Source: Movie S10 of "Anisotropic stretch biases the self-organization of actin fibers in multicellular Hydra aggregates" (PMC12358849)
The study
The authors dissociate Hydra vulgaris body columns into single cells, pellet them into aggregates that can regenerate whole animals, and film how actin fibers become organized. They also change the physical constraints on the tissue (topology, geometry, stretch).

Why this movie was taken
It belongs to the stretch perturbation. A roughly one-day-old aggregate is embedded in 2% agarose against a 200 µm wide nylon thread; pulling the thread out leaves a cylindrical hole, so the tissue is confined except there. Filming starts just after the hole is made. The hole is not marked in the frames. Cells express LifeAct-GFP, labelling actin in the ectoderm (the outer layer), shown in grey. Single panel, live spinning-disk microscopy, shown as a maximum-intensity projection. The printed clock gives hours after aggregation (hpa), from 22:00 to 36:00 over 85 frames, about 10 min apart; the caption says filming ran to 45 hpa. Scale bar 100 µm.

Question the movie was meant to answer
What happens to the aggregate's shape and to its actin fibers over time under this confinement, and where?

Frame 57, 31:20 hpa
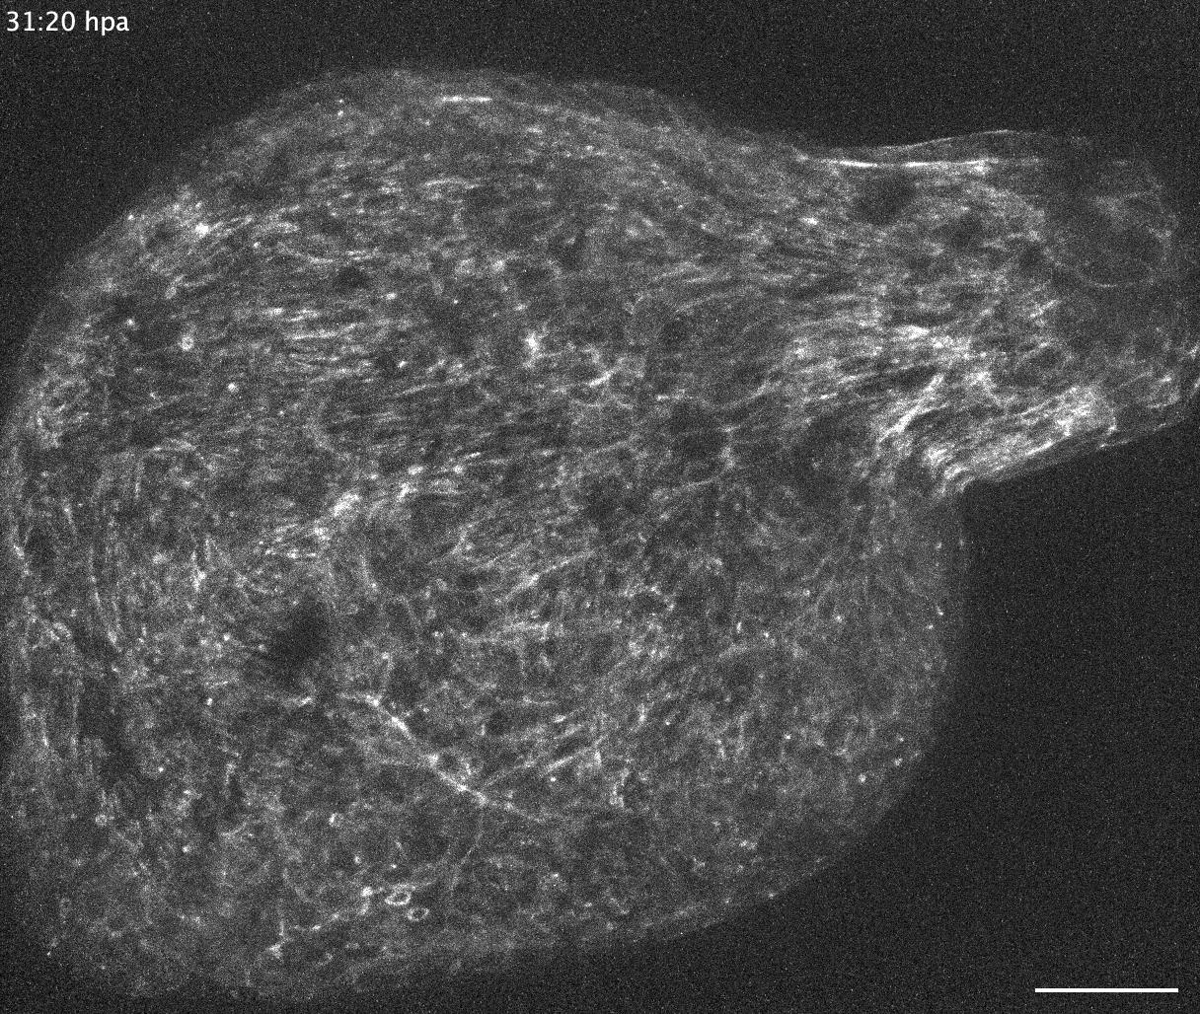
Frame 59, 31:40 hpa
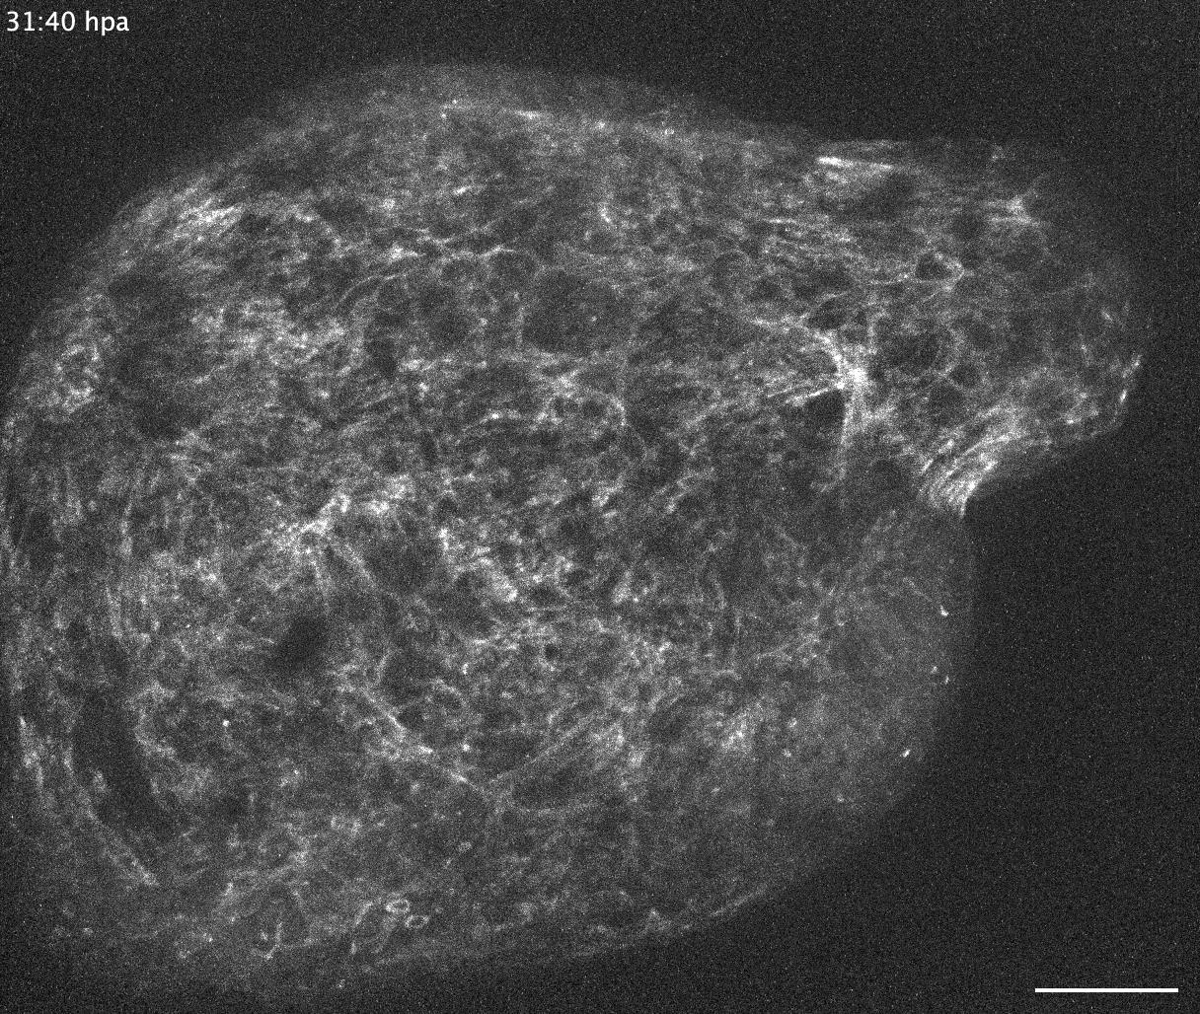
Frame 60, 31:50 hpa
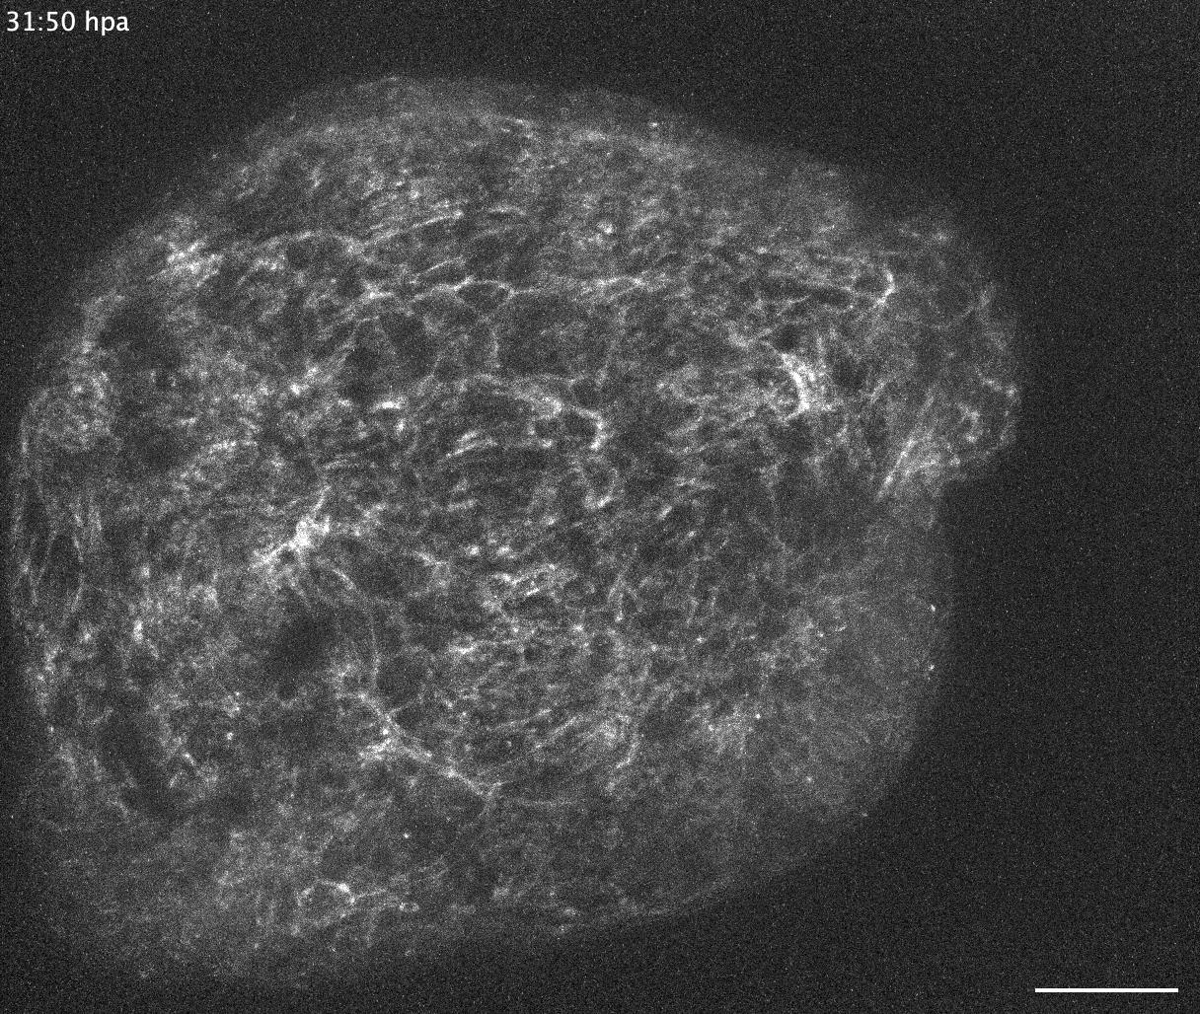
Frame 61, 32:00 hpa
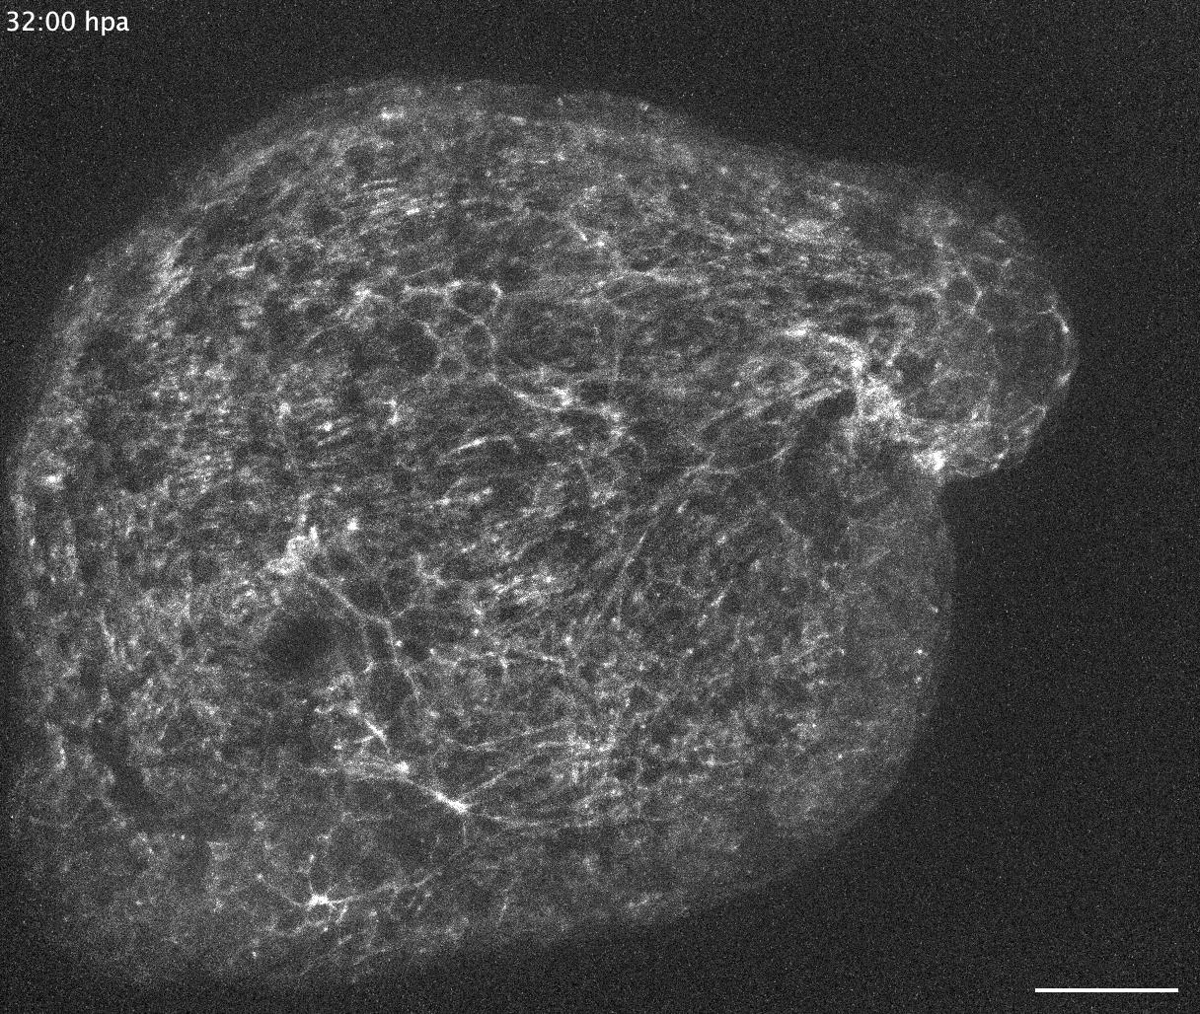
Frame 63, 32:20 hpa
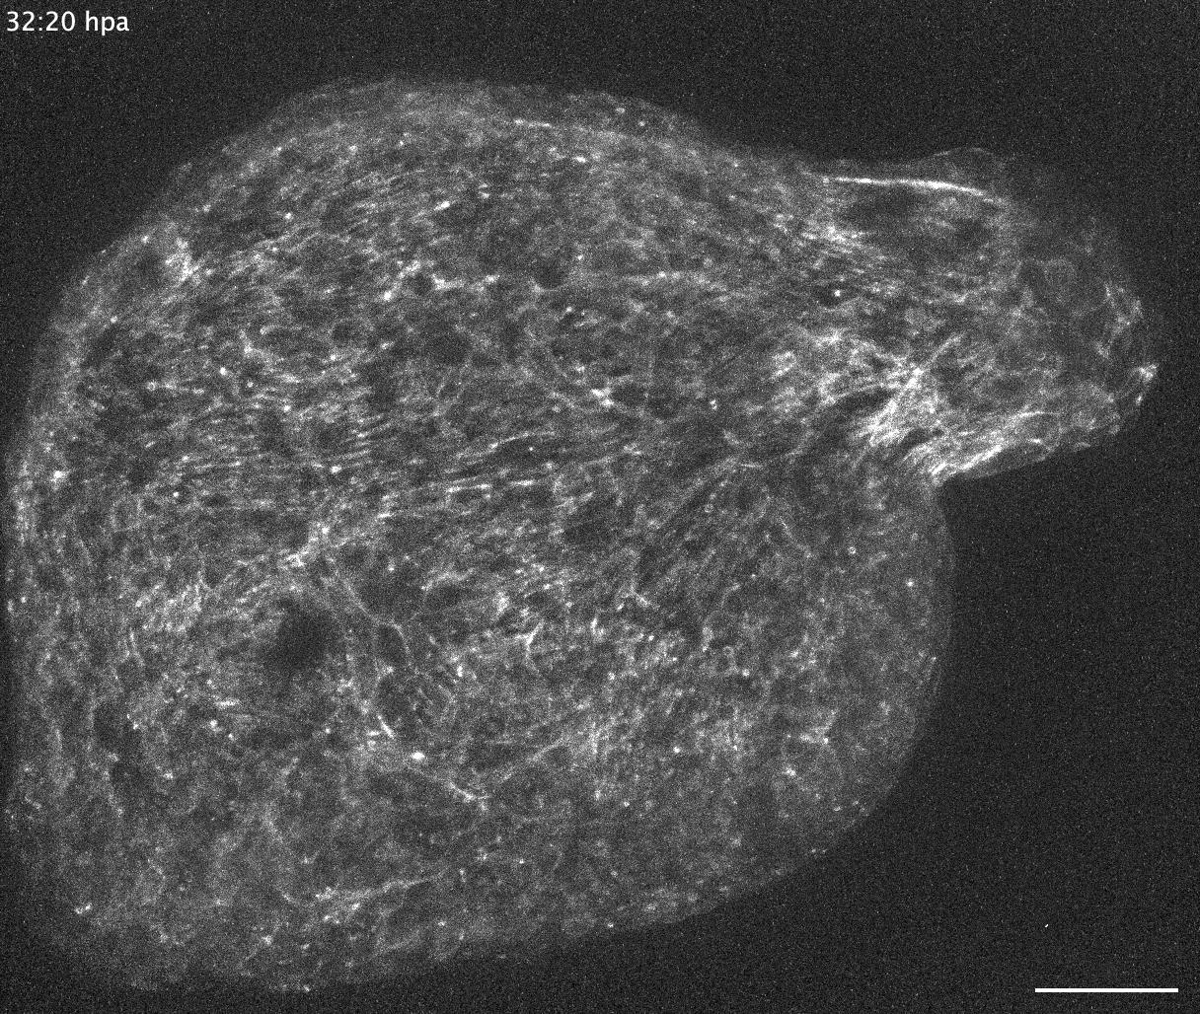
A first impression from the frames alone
Two collapses follow a milder, fluid-conserving contraction by 10 minutes. Seen: at 31:30-31:40 and at 35:00 the finger shortens while several body flanks shift slightly outward. In the next frame (31:50, 35:10) finger and body both shrink, by about 6% of body area and about 35% of total area. The strokes at 30:30 and 33:30 start in the same way but do not collapse. Inference: contraction of a closed, confined tissue raises lumen pressure, and above some threshold the wall opens and leaks. The aggregate would then act like a pressure-limited valve. Against a strict rule, 29:20 shows body loss with no visible precursor, though 10-minute sampling could miss one.

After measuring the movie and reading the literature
Finger retraction comes before some Hydra aggregate collapses
In agarose-confined Hydra cell balls, a finger of tissue in the free hole pulled back without body loss one frame before 4 of 11 deflations, which fits, but does not prove, a mechanism already described for Hydra tissue fragments in which muscle contraction helps an over-inflated ball to tear.

The tests that would decide this claim could not be run: these movies carry no pressure, calcium, dye, 3D volume or contraction block, and 10-20 minute frames hide the order within an event. What follows is timing.

A Hydra aggregate fills by osmosis and empties when its wall tears. In Movie S10 agarose confines the ball except at one hole, where a finger grows out. The reader proposed that two collapses are each announced by a milder, fluid-conserving contraction.

The sequence is there. At 31:30-31:40 the finger lost 6% and then 13% of its area while the body changed by +0.7% and 0.0%; at 31:50 both shrank (-58%, -5.3%). At 35:00 the finger lost 29% while the body gained 0.6%; at 35:10 the finger was gone and total area fell by a third.

The counts narrow the claim. In S10, 2 of 4 losses have this precursor; 28:30 and 29:20 do not. Of six clear retractions, two lead to a loss; those of -22% (30:30) and -34% (33:30) do not. Chance is 0.02-0.04, computed after the fact. 'Fluid-conserving' is not shown: the body gained nothing at 30:30 or 31:40, its outline moved in on one side and out on another, and its height is unknown.

The order recurs in one other aggregate. In S11 (right), 2 of 3 collapses follow by one frame a retraction with an undiminished body; 4 of its 6 retractions lead nowhere. S11 (left), with a tiny finger, gives 0 of 3. S12, fully enclosed, gives 0 of 1: it shrank slowly beside a gap before collapsing. Overall 4 of 11 losses are preceded, and 4 of 12 retractions are followed, by the other.

For those four losses the best reading is that fibre contraction in a nearly full aggregate adds the stress that tears the wall (about 60%). Muscular origin, pressure rise and wall opening are inferred. The main rival is that contractions and ruptures are both common in full aggregates (25%); a leak starting first is 10%. A sharp valve-like threshold is not supported.

The source paper describes inflation and rupture cycles and uses S10 for protrusion and fibre alignment; in the parts read, the strokes are not mentioned. SI Figs. S4, S7 and S8 were not viewed. The mechanism is in print: PMC11925399 reports that ruptures in fragment spheroids form when large-scale contractions occur in inflated tissue. What is left as new is the setting: reaggregated, confined tissue whose finger makes strokes visible, in two aggregates. Useful as a readout, modest as a discovery.

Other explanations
1. Retractions and ruptures both become common in full aggregates, with no causal link. For: both cluster at high inflation; 7 of 11 losses lack a precursor; statistics are post hoc. Against: immediate one-frame order in four pairs from two aggregates; but if S11 right is limited to the frames where retractions occur (6 in about 52), two hits in two have chance about 0.013 by simple arithmetic, also post hoc. About 25%. 
2. A small leak starts first and the 'precursor' is its first sign. For: at 31:40 the finger lost area and the body gained none; S12 shrinks for three frames before collapsing; S11 right at 48.63 h loses both. Against: 35:00 and S11 63.48 h, where the body grew by more than the usual step. About 10% in general; plausible for 31:40. 
3. Stage, focus or splice artefact. Against: edges move in different directions, and the pattern recurs in bright field. Under 3%. 
4. Imaging damage or loss of the sample at 35:10. Against: abrupt deflation is routine in these aggregates. Under 3%.

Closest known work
NEAREST: PMC11925399 (opened; Development 2025). In Hydra fragment spheroids, ruptures form when large-scale actomyosin contractions occur in an osmotically inflated spheroid; contractions raise lumen pressure and focus stress at actin foci; 33 rupture holes in 19 movies, typically resealing within about 10 min. Same mechanism, better evidence. What is left as new: reaggregated cells instead of fragments, agarose confinement, and a finger whose retraction makes the strokes visible. 
PMC8664257 (opened): inflation to a critical stretch, rupture, deflation; also mentions reaggregates. No contraction precursor in the passages read. 
PMC13089338 (opened): pressure-sensitive aboral valve in Nematostella. Same idea of pressure relief; other animal and a dedicated structure not shown here. 
PMC12358849 (source, opened): inflation and rupture cycles. 
PMC11740953 (not opened, abstract only): compressed Hydra tissue and actin defects.

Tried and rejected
2D volume balance: does not close, so 'fluid-conserving' stays unproven. Stroke-size threshold: rejected (34% did not collapse, 13% did). Strict rule that collapse needs a precursor: rejected (7 of 11 without). S5 deflation scoring: segmentation noise of several per cent. S2: frequent reversible area dips of 1-5%, no finger. The S11 finger measure counts dark pixels over thread debris, so it gives sign and timing only; right-aggregate events were checked by eye. Its stroke cut-off was set after seeing the traces and may miss small strokes in the left aggregate. The first multi-movie script returned nothing and was rerun.

